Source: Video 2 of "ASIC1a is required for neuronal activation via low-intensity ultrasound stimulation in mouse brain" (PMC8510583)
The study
The authors apply low-intensity ultrasound to mouse brain and to cultured mouse cortical neurons, and test which mechanosensitive channels and cell structures may be involved in any response.

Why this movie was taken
It is one of the recordings comparing ultrasound settings. Primary neurons cultured from neonatal mouse cortex are loaded with a calcium-sensitive dye (brighter when calcium rises), most likely Oregon Green 488 BAPTA-1 AM; the caption does not name it. Single panel, shown in greyscale, widefield fluorescence. No inhibitor is mentioned. A glass micropipette attached to a 1 MHz transducer guides ultrasound to the cells, its tip about 20 µm above them. The setting is 700 mVpp, 20% duty cycle, for 3 s, which delivers both ultrasound pressure and acoustic streaming. According to the caption, a dashed outline of the micropipette tip appears when the ultrasound generator is on. Frame interval and scale are not given.

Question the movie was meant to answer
Does the calcium signal in the cultured neurons change with this combined ultrasound setting, and if so, when and in which cells or parts of cells?

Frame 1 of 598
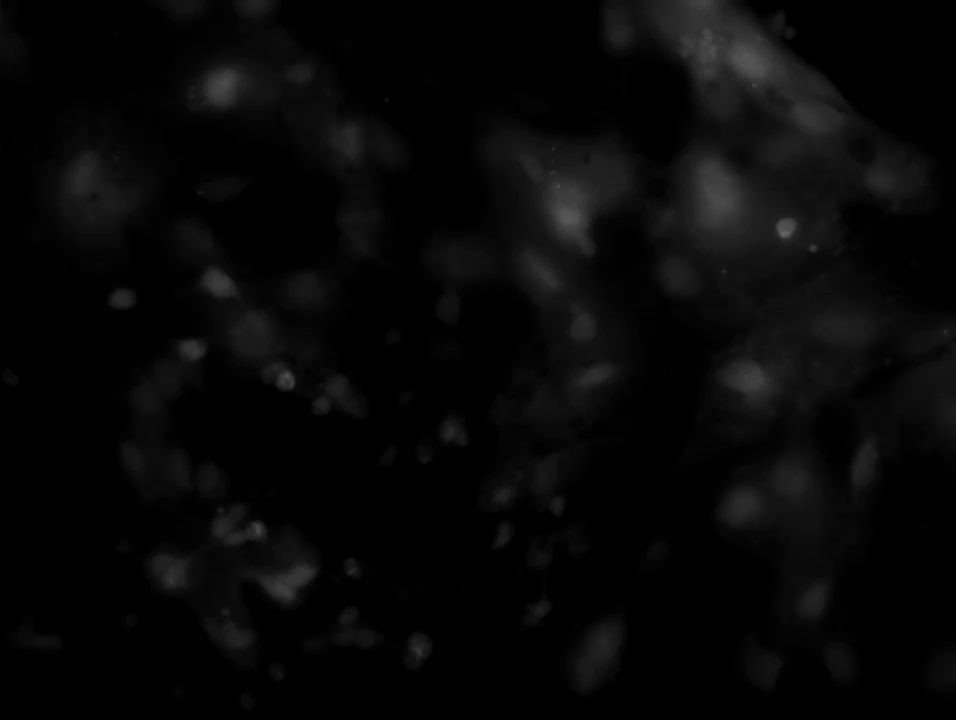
This primary culture from neonatal mouse cortex is at rest, before stimulation: no dashed pipette outline is present, and most somata are dim. Resting neurons hold cytosolic calcium near 100 nM, roughly ten-thousand-fold below the medium, by pumping it out across the membrane and into the endoplasmic reticulum. That gradient lets even a brief channel opening raise dye fluorescence. Calcium could enter through mechanosensitive channels directly, or through voltage-gated channels and NMDA receptors once the cells depolarise, and stores could amplify it.

The experiment asks whether pressure plus streaming, which could shear and bend the membrane, triggers such a rise. Streaming might pull on the thin neurites or deform the somata, so where a signal begins would be informative.

The cells lie in loose clusters joined by faint sheets and processes. Rounded or spindle-shaped somata are probably neurons, while the broad, diffuse cells may be glia, which such cultures often contain; glia also load these dyes and make calcium signals. Small, bright, compact bodies may be dying cells or debris. Uneven brightness here need not mean uneven calcium, because a single-wavelength dye also reports loading and cell thickness; only change over time within a cell will be informative.

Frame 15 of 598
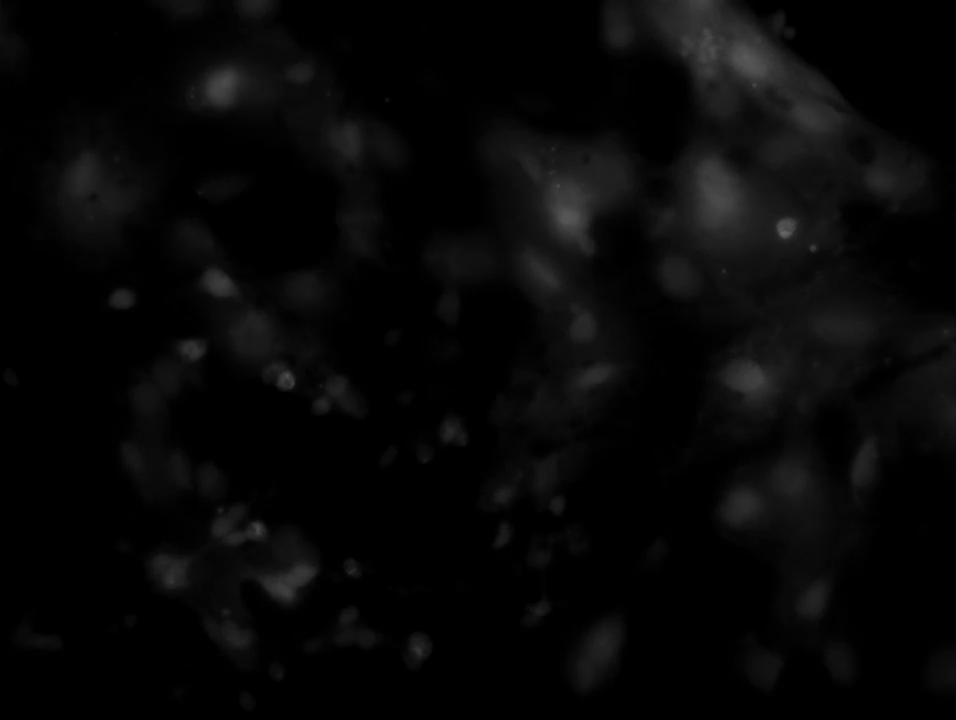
The culture is still at rest. No soma, neurite or broad, possibly glial cell shows a lasting change in calcium signal from frame 1 to frame 15, and the dashed pipette outline has not appeared, so the ultrasound is off. In these cells, calcium leak and extrusion by pumps and exchangers are probably in balance.

No synchronised network burst is visible either. Cultured cortical neurons often fire such bursts spontaneously once their synapses mature, and each brings a calcium rise shared by many somata. Their absence here may mean a quiet or immature network, or simply too short a window, since the frame interval is unknown. Isolated action potentials could also go unseen, because each adds little calcium to a soma this dim.

The cells also hold their positions and shapes, so nothing is visibly pulling on them yet. This gives a steady baseline for judging a later rise, although spontaneous activity is not ruled out.

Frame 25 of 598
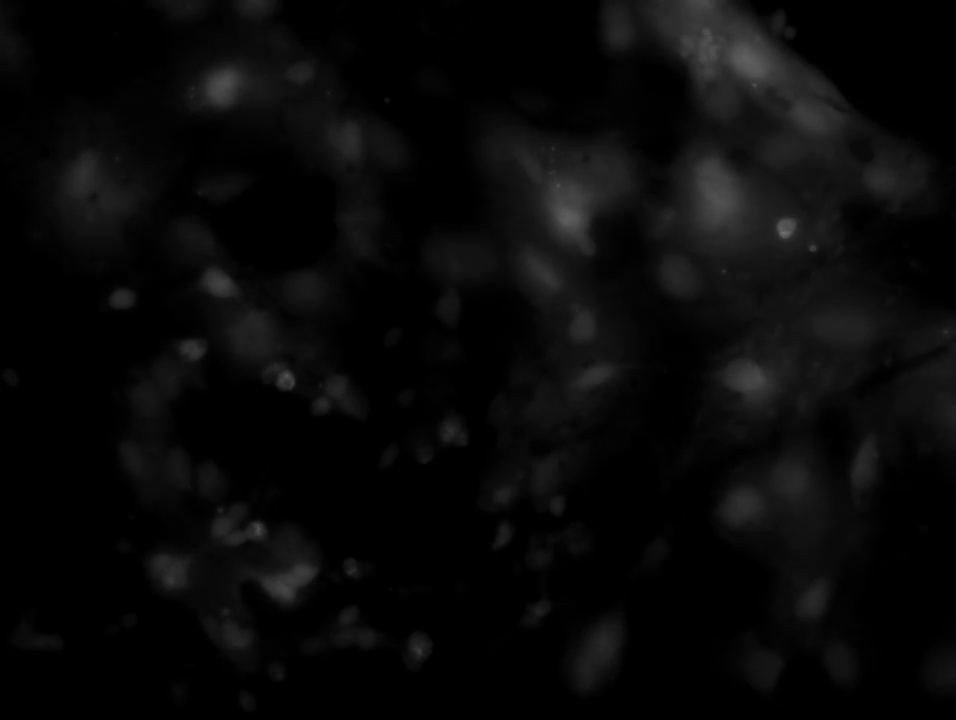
The culture remains at rest, with the dashed pipette outline absent. From about frame 22 the whole field steps up by roughly a tenth, but this is not calcium entry: neurons, broad, possibly glial cells and a small inert-looking bright body all lift together, within a few frames. A change in lamp or camera output explains that better than cells of different kinds opening channels in unison. The spindle-shaped soma in the cluster at the right brightens only as much as the rest.

No soma or neurite brightens beyond this shared step and then fades, as a neuron firing a strong burst would when pumps and exchangers clear its calcium. Nor does a wave pass from cell to cell, as astrocytes can produce in other cultures. The longer quiet stretch therefore adds a little to the baseline, although small or slow fluctuations could still be hidden in this dim signal.

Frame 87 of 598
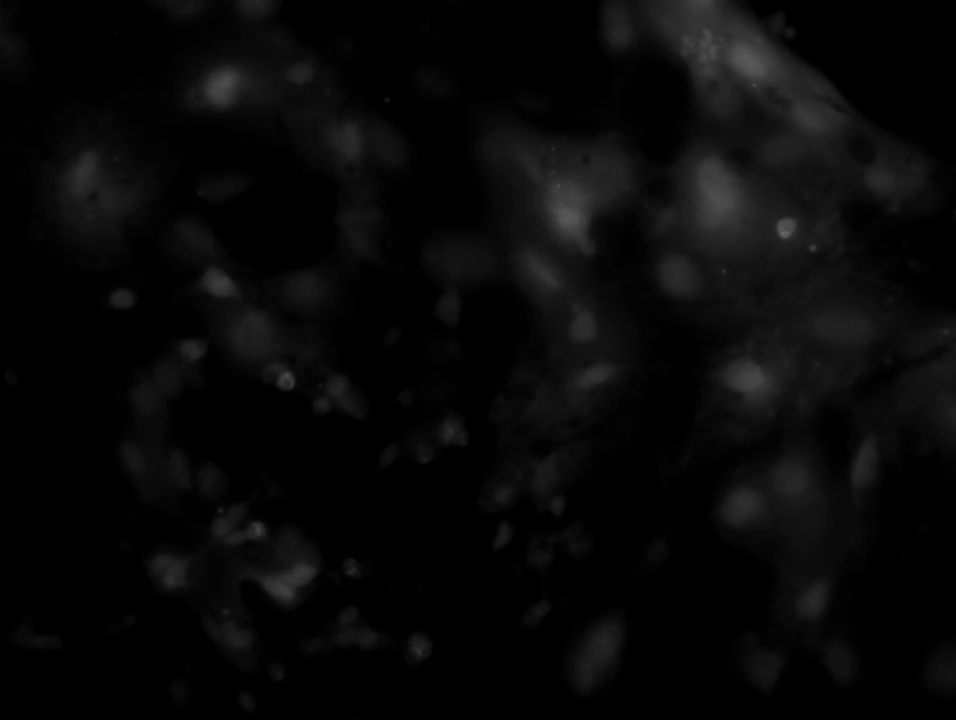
The culture is still at rest, with the dashed pipette outline absent, so the ultrasound has not started. From frame 25 to frame 87, no soma, neurite or broad, possibly glial cell shows the fast rise and slower recovery expected when calcium enters and is cleared. The soma of the spindle-shaped cell at the right stays level after the earlier field-wide step, which supports reading that step as a change in illumination or camera output.

This longer quiet period makes frequent, strong network bursts less likely in this culture, although rare bursts or single spikes could still be missed. Slow drifts do occur: most broad cells and small bodies fade by about 3 to 9%, as bleaching or dye loss would cause, while an oval soma near the spindle-shaped one climbs by about 13%. That climb could be a slow rise in resting calcium or a small change in focus. Neither drift looks like the progressive overload of failing membranes.

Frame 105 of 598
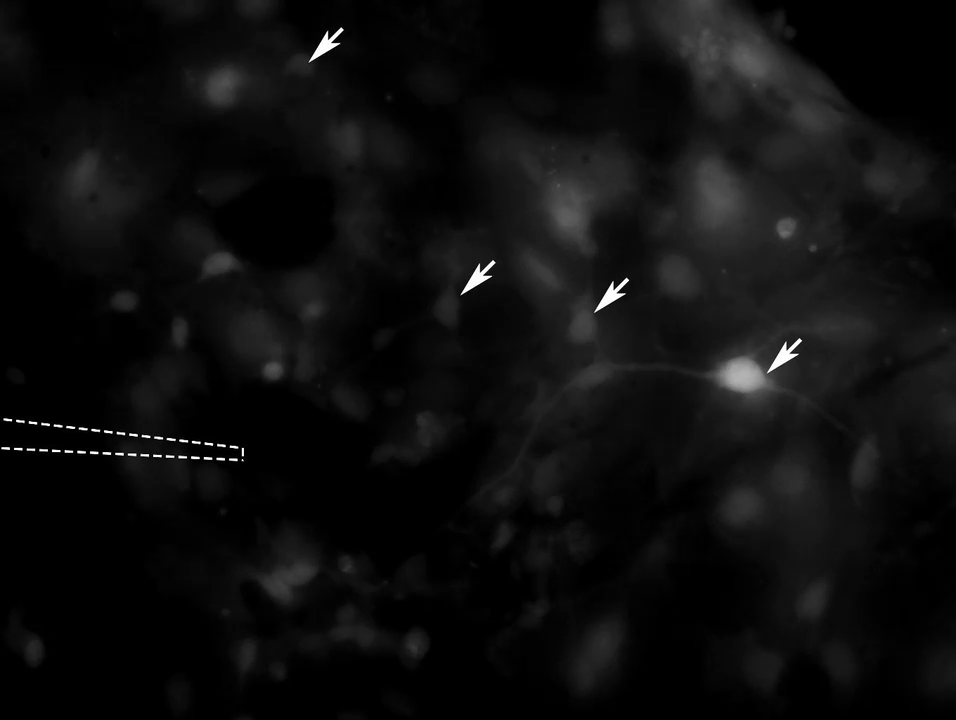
The ultrasound is now acting on the culture, and one neuron to the right of centre has raised its calcium sharply. Its soma brightens slightly by frame 102 and strongly by 105, and its long processes become visible on both sides. Soma and process start in the same image, so neither is seen to lead, but the process near the soma reaches nearly its full brightness by 105 while the soma is still climbing. Thin neurites, with much membrane per volume, would fill faster. Depolarisation probably opens voltage-gated calcium channels, perhaps after mechanosensitive channels open.

Streaming has probably begun by 102, just before the outline is drawn: loose bodies beyond the pipette's lower side have been stripped away, and the attached somata above the tip are pushed away from it by 105. Displacement alone cannot explain the responding neuron, which brightens nearly in place.

The response is strongest in this cell but not exclusive to it. The two middle arrowed somata already rise modestly, beyond a faint lift shared by the whole cell layer, while the uppermost stays dim. Attachment, neurite geometry or channel content may set sensitivity. A coincidental burst is possible, but the quiet baseline makes it less likely.

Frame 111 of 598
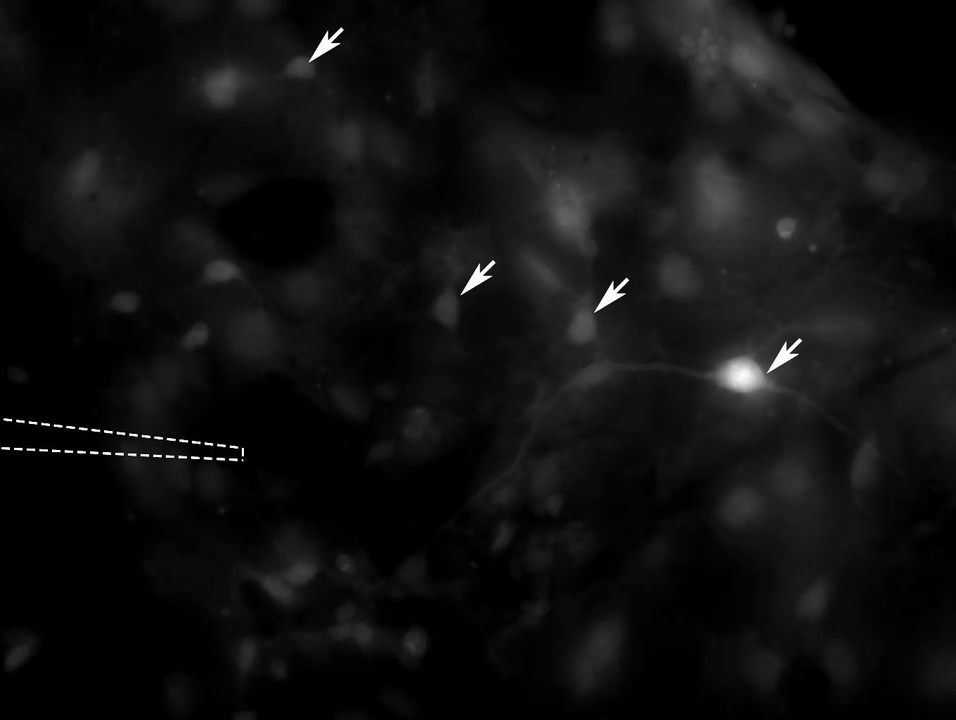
Calcium influx still outpaces removal in the first responding neuron while the ultrasound stays on. Its soma climbs steadily from frame 105 to 111, whereas its nearby process has already levelled off, so entry and removal may be balanced sooner in thin neurites. Such a build-up fits repeated firing or sustained depolarisation better than one action potential; in other cultured neurons, strong signals from a similar dye came mainly from spikes riding on depolarised plateaus (PMC11452489). Store release could contribute.

Other neurons are joining. The uppermost arrowed soma becomes distinct from frame 109, the two middle ones keep brightening, and a faint soma at the far end of the long process begins to show below and ahead of the tip. The cells may differ in mechanical threshold, or the first neuron may excite others synaptically; no travelling signal links them here.

Streaming strips away a small rounded body near the tip, present at 107 and gone by 109. A soma above the tip, pushed away from it by a good part of its own width at 105, has come roughly halfway back by 110, as an elastic cell layer would. The arrowed middle cells hold their places, so displacement does not explain their brightening.

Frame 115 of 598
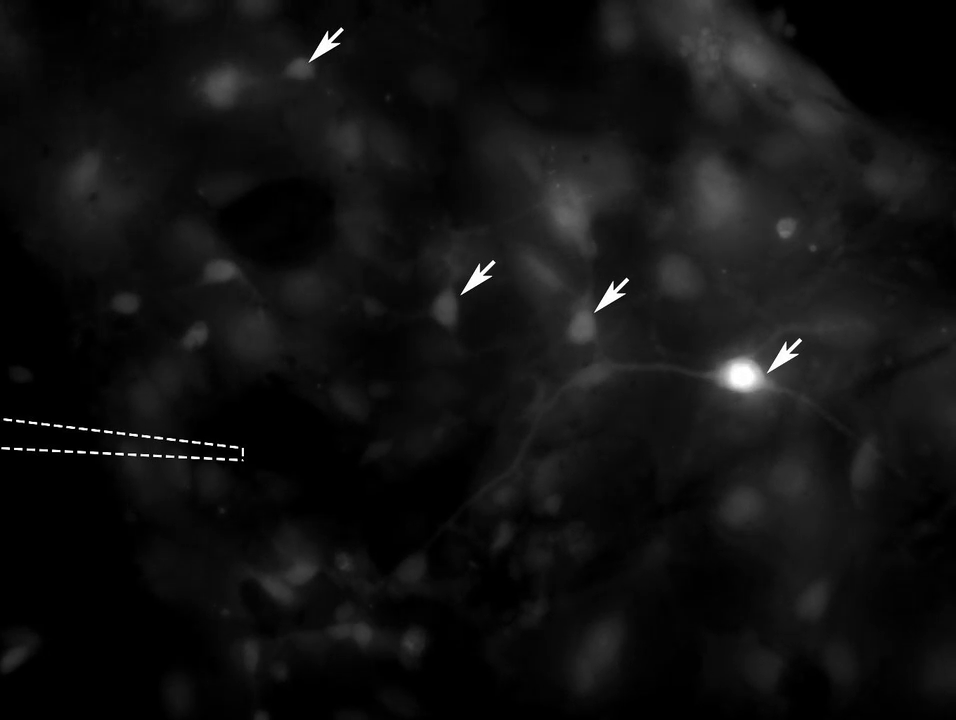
The first responding neuron is still gaining calcium, so influx or store release continues to exceed clearance. Its soma brightens again by frame 112, and from then its core is clipped by the camera or display, so a slowing rise there could no longer be read; the clipped area still widens to 115. Its process toward the cluster below the tip can be followed further at 115. Active spread of depolarisation explains this better than calcium diffusing from the soma, because buffers slow calcium strongly over such distances.

The recruited neurons are gaining too. Both middle arrowed somata brighten clearly and the uppermost one less. The soma at the far end of the long process grows more distinct, so the process beside it may carry that cell's calcium as well as the first responder's. A soma in the row below also brightens. The broad, possibly glial cells and an inert-looking body lift together by a small amount, which may be glow rather than calcium.

Streaming has carried away more loosely held material: a body between the tip and the arrowed cells and a faint elongated one higher up are both gone by 112. Flow is clearly acting here, but these frames cannot separate its effect from that of pressure.

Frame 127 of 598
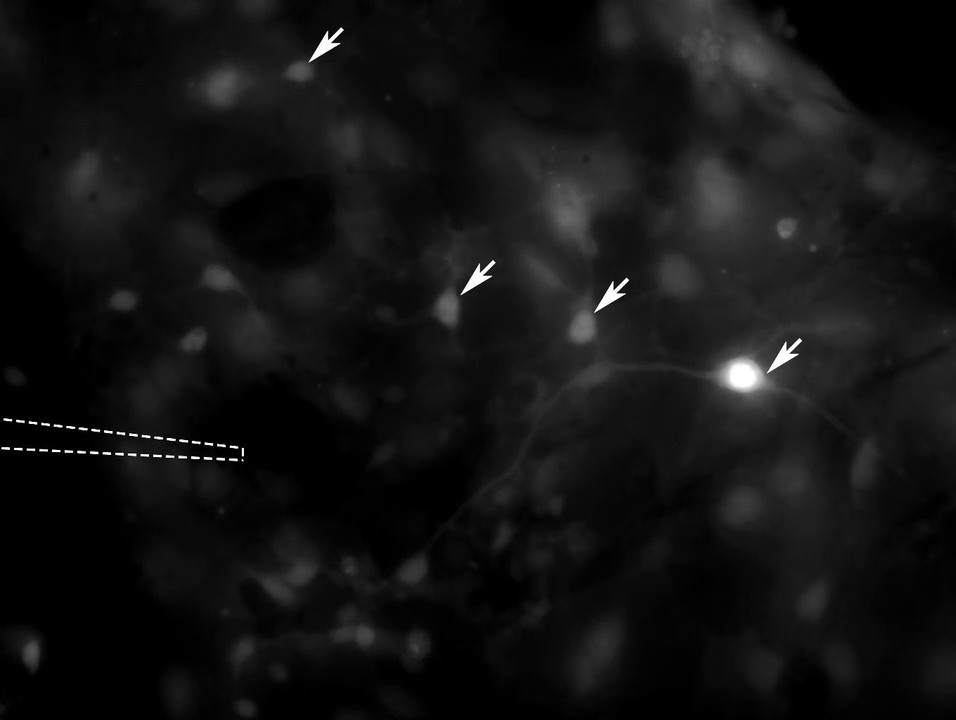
The first responding neuron is still holding or adding calcium while the outline stays on. The clipped core of its soma widens through frame 127, so the total is probably still rising, though glow from so bright a cell makes this hard to measure. Its nearby process no longer gains, so pumps and exchangers there may already balance entry while the soma accumulates.

The other neurons are filling steadily. The left middle arrowed soma brightens by nearly half, the right one and the uppermost by less. The soma at the far end of the long process rises by about half again, in place, so displacement cannot account for it, and a soma in the row below gains as well. There is no abrupt jump or spreading wave. The slow climb fits continued weak entry, low-rate firing or gradual synaptic recruitment.

The somata above the tip spring partly back toward their resting places between frames 119 and 122, before the outline disappears. The flow may therefore have eased already, yet calcium keeps rising in the later cells. Farther out, an elongated body beyond the pipette's lower side still turns upright; its brightening may reflect orientation or focus.

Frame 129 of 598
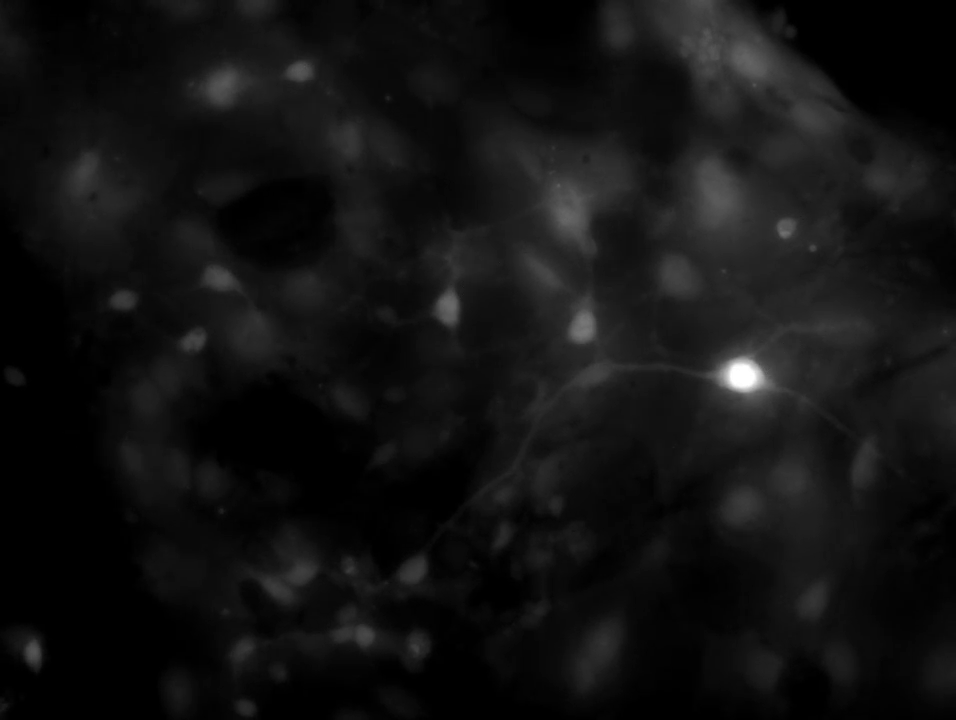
The ultrasound outline has just disappeared by frame 129, but calcium in the responding neurons has not fallen. The first responder's soma remains clipped and its long process stays visible, so its signal outlasts the outline by at least this brief interval. If the outline marks the full 3 s, the movie runs at roughly 8 frames per second, and two frames are about a quarter of a second; the true rate could be somewhat higher, since tissue moved before the outline was drawn. Pumps, exchangers and store uptake usually need longer to clear a large load, so persistence this early does not yet show continued firing or store release.

The left middle arrowed soma and the neuron at the far end of the long process edge upward, continuing their slow climb, while the broad, possibly glial cells stay level. No additional cell lights up, as a strong rebound discharge might produce. No recoil coincides with the outline's end, because the somata above the tip had already sprung most of the way back. How quickly each cell now recovers will be more informative.

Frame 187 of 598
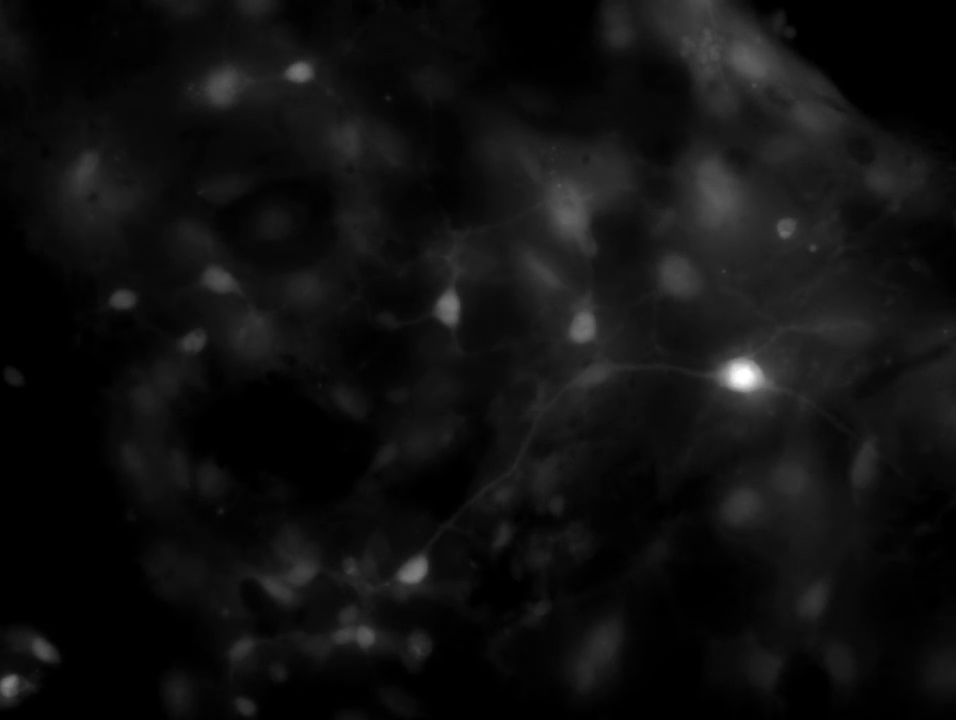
The first responding neuron is beginning to clear calcium, but slowly. Its soma's clipped core shrinks to about a third of its area by frame 187 and its nearby process loses about a quarter of its signal, so removal now probably outpaces entry. At the earlier estimate of 8 frames per second, about 7 s have passed since the outline vanished. So long a tail suggests a heavy load, slow mitochondrial release or some continuing entry; dye buffering would prolong it too.

The neurons that joined later are instead still filling well after the outline has gone. The right middle arrowed soma peaks by about frame 142, the left one by about 160 and the uppermost by about 173. The neuron at the far end of the long process doubles its brightness, in place, and peaks only near 182. A soma in the row below follows a similar course. The stretch of process beside the far neuron brightens while the part near the first responder fades, so that stretch probably belongs at least partly to the second cell.

These staggered peaks run roughly with distance from the first responder rather than from the tip. Delayed synaptic excitation or slow store release could explain them, but neither is shown.

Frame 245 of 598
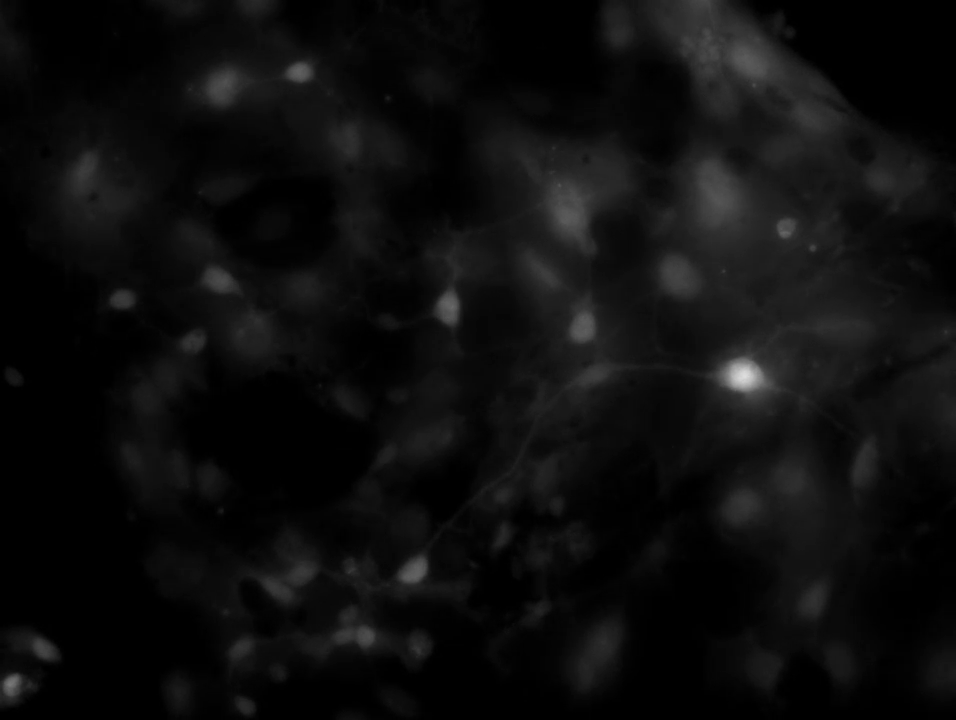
The first responding neuron is now steadily clearing its calcium load. Its soma loses its clipped core by about frame 221, so the decline can be read directly there, and its process fades with it while the soma stays far brighter than its neighbours. At the earlier estimate of 8 frames per second, about 14 s have passed since the outline vanished. The smooth decline, without renewed jumps, fits removal exceeding any remaining entry, with mitochondrial release or residual firing perhaps slowing it. The cell keeps its shape and retains dye, which argues against gross membrane rupture, though not against brief, resealed damage.

The later neurons have also passed their peaks. The far neuron and the three other arrowed somata each lose about a fifth of their brightness, against about 7% in the broad, possibly glial cells, so they are clearing calcium and not merely bleaching. The process beside the far neuron fades with its soma. Clearance is thus shared by all the responders, and no new cell joins.

